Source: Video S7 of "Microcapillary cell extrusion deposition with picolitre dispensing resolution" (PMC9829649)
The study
The authors build a piezo-driven dispenser in which a steel plunger pushes liquid through a pulled glass microcapillary in very small steps. They image inside and around the glass to see how 3T3 fibroblasts, loaded as a suspension or a dense pellet, behave during dispensing.

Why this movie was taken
It belongs to the part on cell suspensions in culture medium inside a back-filled capillary, where an air bubble can become trapped in the bore. This view appears to show the wide, unpulled part of the glass (nominal outer diameter 1030 µm, inner 500 µm) with such a bubble. Imaging is by ordinary light through a magnifying lens; there is no fluorescent marker. Single panel. The printed clock (mm:ss) runs from 00:00 to 00:35; 107 frames. Scale bar 200 µm. The paper does not identify the dark mottled band across the capillary, and whether the plunger is being stepped here is not stated.

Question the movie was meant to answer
How do suspended cells and the surrounding liquid behave in a capillary that contains an air bubble?

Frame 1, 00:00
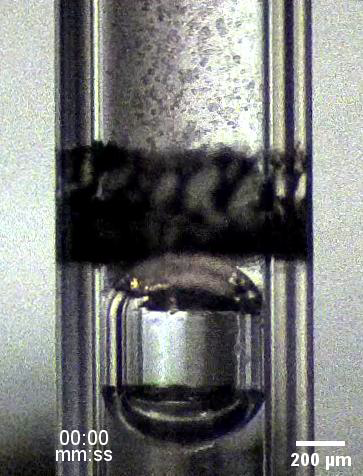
Suspended 3T3 fibroblasts sit in culture medium inside a glass bore, with an air bubble plugging the path along it. These fibroblasts normally spread on a substrate, but once detached they round up. The specks above the dark band, roughly 15–20 µm across with some larger clumps, fit single rounded cells and small aggregates, though debris can't be excluded without a label. Such cells are slightly denser than medium, so in still liquid they typically sink at several micrometres per second, while any bulk flow carries them along.

The bubble's two curved caps show medium wetting the glass around trapped air, probably leaving only a thin film along the wall. Its caps could halt sinking cells or hold them at the air–liquid surface, and its compressibility could blunt a plunger step. The movie can test whether cells settle, drift together or pass the bubble.

At the start, cells are scattered through the medium above the band rather than packed into a pellet, and none can be made out clearly below the bubble. The band crosses the glass walls as well as the bore, so it is probably a mark on the outside, not a cell layer; it hides whatever lies behind it. One frame cannot reveal flow or viability.

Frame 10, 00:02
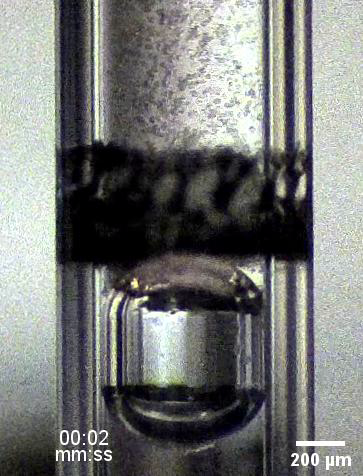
The suspended fibroblasts are sinking together through medium that is itself at rest. Everywhere above the band where cells can be followed, they shift toward the bubble by about 20 µm in these three seconds, or roughly 6 µm/s, a little slower toward the dimmer side of the bore. Both bubble caps stay within a fraction of a micrometre, so the liquid column is not carrying the cells and the trapped air is not being squeezed.

Gravity explains this well. A rounded cell 15 µm across, with the density of 1.062 g/cm³ used for marrow stromal cells (PMC12000163), would fall at about 6–7 µm/s in water-like medium. Slow convection would need a rising stream somewhere, and none appears, although the dimmest edge of the bore can't be read.

Cells differ in speed, so neighbours slowly lose their spacing. The band's mottling stays fixed while the cells move, which supports a mark on the glass. No cells have visibly collected at the exposed part of the upper cap or passed the bubble.

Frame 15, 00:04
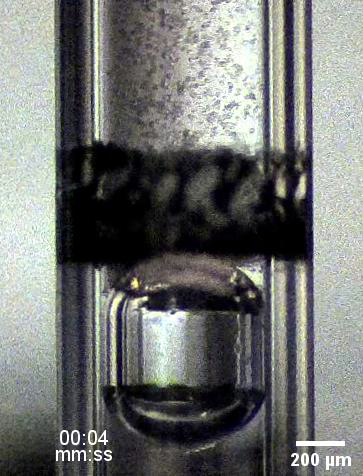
The fibroblasts keep sinking at the same pace while the bubble still plugs the bore. Over these two seconds the cells above the band move toward the bubble by about 10 µm, again close to 6 µm/s. Both caps keep their place and curvature to within a fraction of a micrometre, so the liquid column is not advancing and the air is not measurably compressed. A steady speed in a still column is what gravity should give, since a cell this small reaches its terminal speed almost at once.

The fall is less than one cell diameter, so the pattern seems only slightly changed and no layer thickens above the band. The curved glass also widens the bore's image sideways, so the cells are narrower than they look, but it does not stretch distances along the bore. No cell is seen crossing the film beside the bubble, and the band could hide cells gathering just above the cap.

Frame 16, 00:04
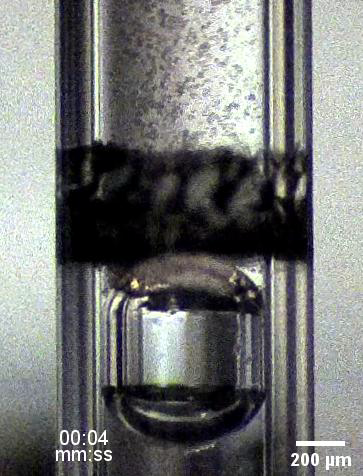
The fibroblasts near one wall of the bore barely move over this interval of less than a second. Several cells and small clumps just above the band keep their spacing and shift by no more than a few micrometres, close to the image noise. At the sinking speed already seen they should fall only about 2 µm here, so the near-stillness fits slow settling and argues against a fast stream along this wall. Cells loosely touching the wall would also look still for so short a time, but spreading normally takes many minutes, so firm attachment is unlikely to show here.

Fainter cells deeper in the bore change appearance from frame to frame as focus and noise vary, yet their average shift is the same small downward one. Both bubble caps hold their position, with no visible compression or advance, and no cells are seen passing the bubble.

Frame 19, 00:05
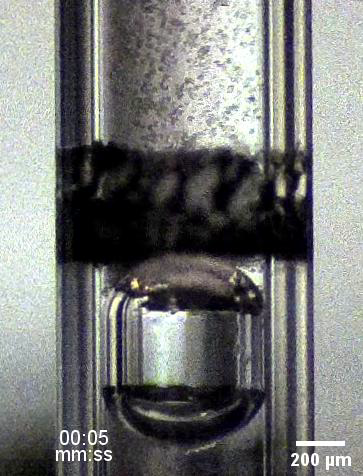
The fibroblasts continue their slow fall, and there is still no sign of the plunger driving the suspension along the bore. Darker cells and clumps near the glass keep their spacing and drop by about 6–7 µm over the second, less than half a cell diameter, which is why they look almost fixed by eye.

Cells toward the middle of the bore fall at a similar rate, so the movement does not have the shape of pressure-driven flow, in which the middle would clearly outrun the wall. Toward the dimmer side they move at about half that speed. Some of this could be retarding drag close to glass, or a weak return flow, but poorer contrast there makes the difference uncertain.

The bubble's caps keep their position and curvature, so the trapped air shows no visible compression or advance. No cells visibly gather at the exposed upper cap or pass the bubble.

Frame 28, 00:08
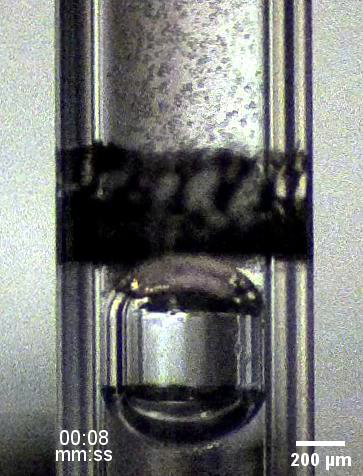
Liquid above the bubble has just been pushed toward it, carrying the fibroblasts along and squeezing the trapped air. For most of these three seconds the cells keep sinking at 6–7 µm/s over a still upper cap. Then, at 00:08, the cap jumps about 5 µm toward the lower cap in less than a second, and the cells more than double their speed to roughly 15–17 µm/s. The jump appears across the whole readable bore, wall included.

The lower cap does not move. The bubble therefore shortens instead of sliding, and the liquid below it gains almost nothing from the push. For a 500 µm bore, 5 µm of cap travel is about 1 nL of liquid, taken up by compression of the air. A forward plunger stroke is the likeliest cause, but a disturbance elsewhere in the liquid line could do the same.

The push adds to settling; it does not replace it. Cells near the glass respond too, so they are loose in the medium. None is seen passing the bubble.

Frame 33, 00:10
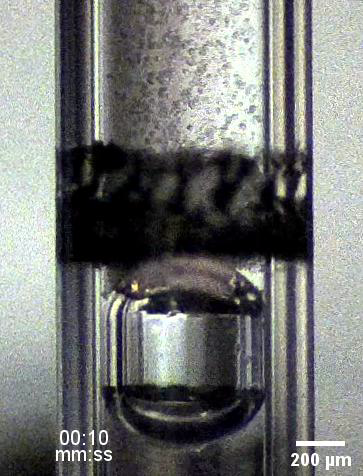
The push on the bubble is dying away, and the fibroblasts are slowing with it. Over about two seconds the upper cap advances another 6 µm, fast at first and then more gently, while the lower cap stays fixed, so the air is still being compressed. The cells fall about 17 µm, at roughly 10 µm/s on average, slowing from about 14 µm/s toward 8–9.

The sudden start and gradual tail suggest a quick stroke whose liquid arrives over seconds, probably because of flow resistance or springiness in the line or seal above. As pressure in the bubble rises it pushes back, which also slows the inflow.

The number of cells in view hardly changes, because the column continues above: cells leaving behind the band are replaced. Small bumps along one side of the bubble hold their place even as the cap advances beside them, so they are fixed to the wall or its film and are not cells being swept past.

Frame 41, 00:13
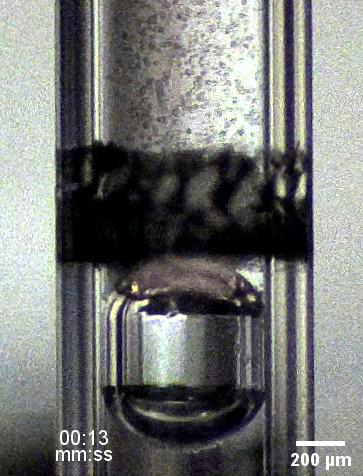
The fibroblasts are returning to their ordinary sinking speed as the last of the push drains into the bubble. Over these three seconds the upper cap creeps about another 4 µm, bringing the shortening to about 15 µm, with the lower cap still unmoved. Cells fall about 8 µm/s, only a little faster than before the push.

Two darker cells or small clumps just above the band show this individually. They descend about 18 and 27 µm, so they do not fall at quite the same rate. Differences in size, density or distance from the glass would separate them, since the slow inflow moves both alike. Gravity now accounts for most of the descent and the remaining inflow for the rest.

Farther from the wall, a dark elongated patch becomes visible, possibly an aggregate or overlapping cells. No cell layer is visible above the band, which could hide sinking cells.

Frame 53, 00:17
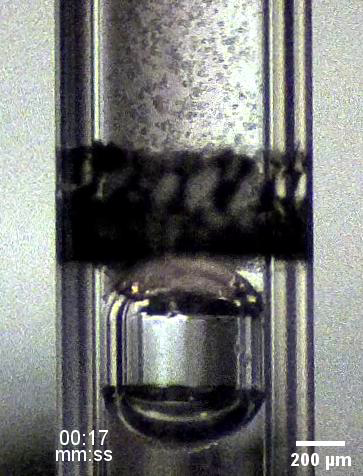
The fibroblasts are back to sinking under gravity above a bubble that remains compressed. Over these four seconds the upper cap advances less than 2 µm and levels off about 17 µm nearer the lower cap than at the start, while cells fall near 6–7 µm/s, as they did before the push. From the bubble's size, the air has lost roughly 3% of its volume, which would raise its pressure by about 3 kPa if little air dissolves. The lower liquid still does not visibly advance, so a high resistance below, probably the narrow tip, holds it back.

The pair near the band can still be followed. One drops about 28 µm and the other only about 10 µm, so it has slowed well below the average, perhaps close to the glass. The elongated patch has separated into smaller pieces, so it was probably cells overlapping through the depth of the bore or a loose aggregate. The bumps beside the bubble stay in place.

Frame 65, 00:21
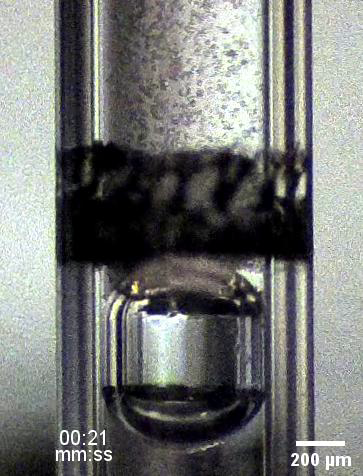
The fibroblasts keep sinking while the bubble begins to re-expand slightly. Over these four seconds the upper cap retreats by about 2.5 µm with the lower cap still fixed, so some of the pushed liquid is moving back up. A relaxing plunger or a leaking seal could do this; the movie can't tell which. The single cells fall at just under 6 µm/s, slightly slower than at rest, as expected if the medium rises gently around them.

Aggregates now stand out as faster fallers. A round clump near the middle of the bore, two or three cells wide, drops about 40 µm, or 10 µm/s, and a dark clump nearer the wall sinks at about 12 µm/s. In a still liquid a larger body outruns single cells, since its weight grows faster than its drag. This size dependence supports gravity, because bulk flow would carry clumps and single cells alike.

No layer thickens above the band, and no cell is seen passing through the wall film.

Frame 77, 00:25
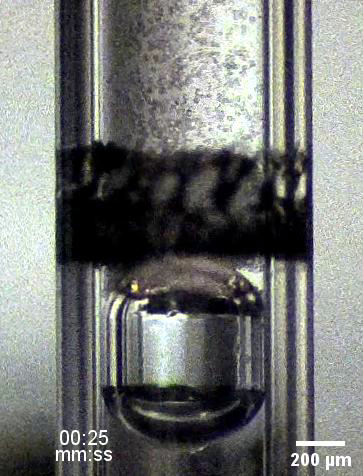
The fibroblasts sink steadily at about 6 µm/s while the bubble goes on relaxing. The upper cap retreats another 3 µm over these four seconds, leaving the bubble about 12 µm shorter than at the start, and the lower cap does not move. The air is returning part of the push upward instead of passing it to the tip. The dark clump near the wall stays whole and falls at about 12 µm/s, twice the speed of single cells, so it is probably a real aggregate and not a chance overlap. Such fast fallers would reach any obstruction first.

The time scale helps explain why no cells pile up on the bubble. The band hides roughly 450 µm of bore, so a cell sinking at 6 µm/s from just above it would need more than a minute to cross, and even the clump would need over half a minute. An empty-looking shoulder on the upper cap therefore does not argue against settling.

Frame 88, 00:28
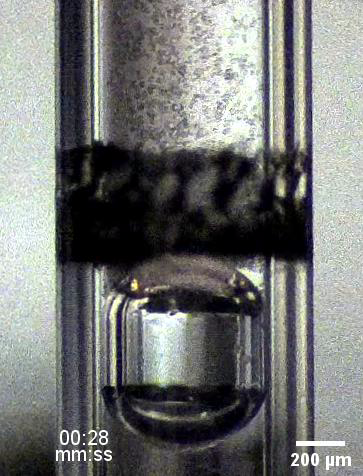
The push on the bubble has just been reversed, and the fibroblasts are lifted with the liquid. For most of these three seconds the cells sink at about 6 µm/s above a nearly steady upper cap. Then, at 00:28, the cap springs back about 6 µm, away from the lower cap, in less than a second, and most cells briefly rise at around 5 µm/s. The lower cap stays fixed, so the bubble lengthens as the air re-expands.

Liquid is therefore leaving the bore above the bubble, about 1 nL of it. A plunger stroke backward would do this, mirroring the earlier push. Cells closest to one wall rise least, as drag from the glass would predict.

The wall film beside a resting bubble can be far thinner than a cell, from tens to hundreds of nanometres in fine glass capillaries (PMC7010761), so it would probably block sinking cells. The bumps beside the bubble do not travel, and that barrier remains untested here.

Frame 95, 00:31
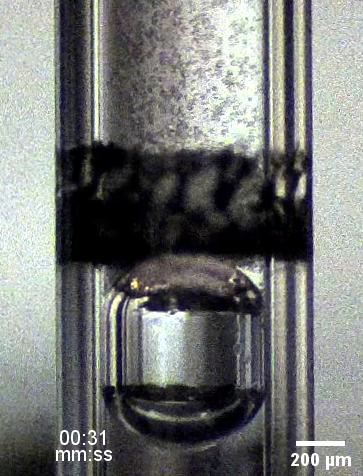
The fibroblasts stop rising and resume sinking as the bubble finishes re-expanding. Over about two seconds the upper cap retreats another 5 µm at a falling rate, ending within 2 µm of where it began the movie, with the lower cap unmoved. The cells turn round within the first second and regain nearly 6 µm/s by the end, so the upward flow fades and gravity takes over again. The compression has thus been almost fully reversible: the air took in the push and gave it back, with no visible advance of the liquid below.

The bumps beside the bubble keep their places along the wall throughout. A freely sinking cell would have moved more than 10 µm in this time, enough to notice here, so they are not cells passing at that speed. They could be droplets, residue or cells held by surface tension in the thin film. This fits the idea that the bubble blocks cells, but no cell is seen arriving at the upper cap and being stopped.

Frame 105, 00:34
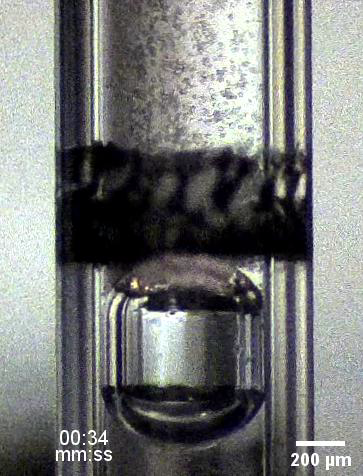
The fibroblasts are again simply sinking above a resting bubble. Over these three seconds the cells fall about 22 µm, or 6–7 µm/s, essentially the speed they had before the bubble was squeezed, so the push and withdrawal left no visible change in how they move. The dark clump near the wall still outruns them, at about 15 µm/s. Individual cells stand out more sharply at times, but their clarity varies from moment to moment, so this probably reflects focus or noise.

Both caps now hold still to within about a micrometre. In a bore of nominally 500 µm a nanolitre shifts the liquid by about 5 µm, so a renewed push of more than a few tenths of a nanolitre would be seen, whereas single picolitre steps, each worth about 5 nm, would not. No cell is seen passing the bubble or collecting on it.

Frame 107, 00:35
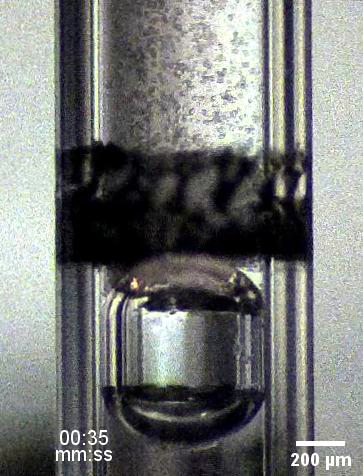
The fibroblasts end the movie still sinking above a bubble that has returned to nearly its original length. In under a second single cells fall about 4 µm, while the dark clump near the wall drops about 8 µm, half a cell diameter. Followed over the past 17 seconds, that clump has fallen about 200 µm, twice as fast as single cells. Both bubble caps hold still.

Over 35 seconds the cells have typically moved 160–260 µm, less than the roughly 450 µm hidden by the band. Cells visible at the start would therefore not have reached the upper cap yet, although cells already behind the band could have. The movie supports loose cells settling under gravity, with one push and one withdrawal of liquid superimposed and absorbed by the air. Whether the bubble blocks cells, collects them or lets them pass remains untested, as does their viability.

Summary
Suspended 3T3 fibroblasts sink steadily through medium above an air bubble that plugs the bore. From 00:00 to 00:08 the cells fall together at about 6 µm/s while both caps stay still, so gravity, not flow, moves them. At 00:08 the upper cap jumps toward the lower one and the cells briefly reach about 15–17 µm/s. The cap levels off about 17 µm in by 00:15 and creeps back some 5 µm from 00:18 to 00:25. At 00:28 it springs back, the cells briefly rise, and by 00:31 the bubble is within 2 µm of its first length and the cells are sinking again.

The lower cap does not visibly move throughout. Liquid was therefore pushed in and later withdrawn above the bubble, probably by the plunger, and the air took up nearly all of it. No cell layer forms and no cell is seen passing the bubble.

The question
The movie answers this in large part. Suspended cells do two things at once: they settle, and they follow the liquid. From 00:08 to 00:17 they travel about 18 µm more than settling alone would give, matching the 17 µm advance of the upper cap. The retreat after 00:28 sets them back by a similar amount to the cap. Aggregates settle faster: one clump falls about 200 µm in the last 17 seconds, near 12 µm/s. No rising stream appears between the push and the withdrawal, so convection is not needed to explain the fall.

The bubble acts as a cushion. About 3 nL enters above it, yet the lower cap moves less than about 0.3 µm, so under about 60 pL reaches the liquid below. That limit still allows picolitre amounts to leave the tip. The plunger's action is not recorded, so the source of the push is inferred. The band hides the bore just above the bubble, so whether cells collect there remains unanswered.

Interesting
Lost dispensing: the air stores a push and gives it back. Trapped air is known to damp flow and delay its response (PMC7231304, PMC7281095). Confidence is high that the bubble shortened and recovered, moderate that the plunger caused it. Log plunger position with both caps and the tip, with and without a bubble.

Settling upstream of a plug: cells sink at about 6 µm/s and clumps at about twice that, so a resting capillary should sort its contents within minutes, and cells would gather on the bubble. Another recording of what appears to be the same capillary shows cells crowded in the tapered neck and few between neck and bubble. Confidence in settling is high; in accumulation on the bubble, low. Image the bore away from the band for several minutes and vary the medium's density.

Partial relaxation: the cap crept back before the sudden withdrawal while the lower cap stayed still, so liquid retreated upward. Seal leakage or plunger relaxation are guesses. Hold a fixed stroke on a sealed capillary and follow the cap.

Bumps in the wall film: they stay in place even as the cap moves beside them, so they are fixed to the wall or its film. Confidence that they are cells is low. Nuclear and viability dyes with a cell-free control would identify them.

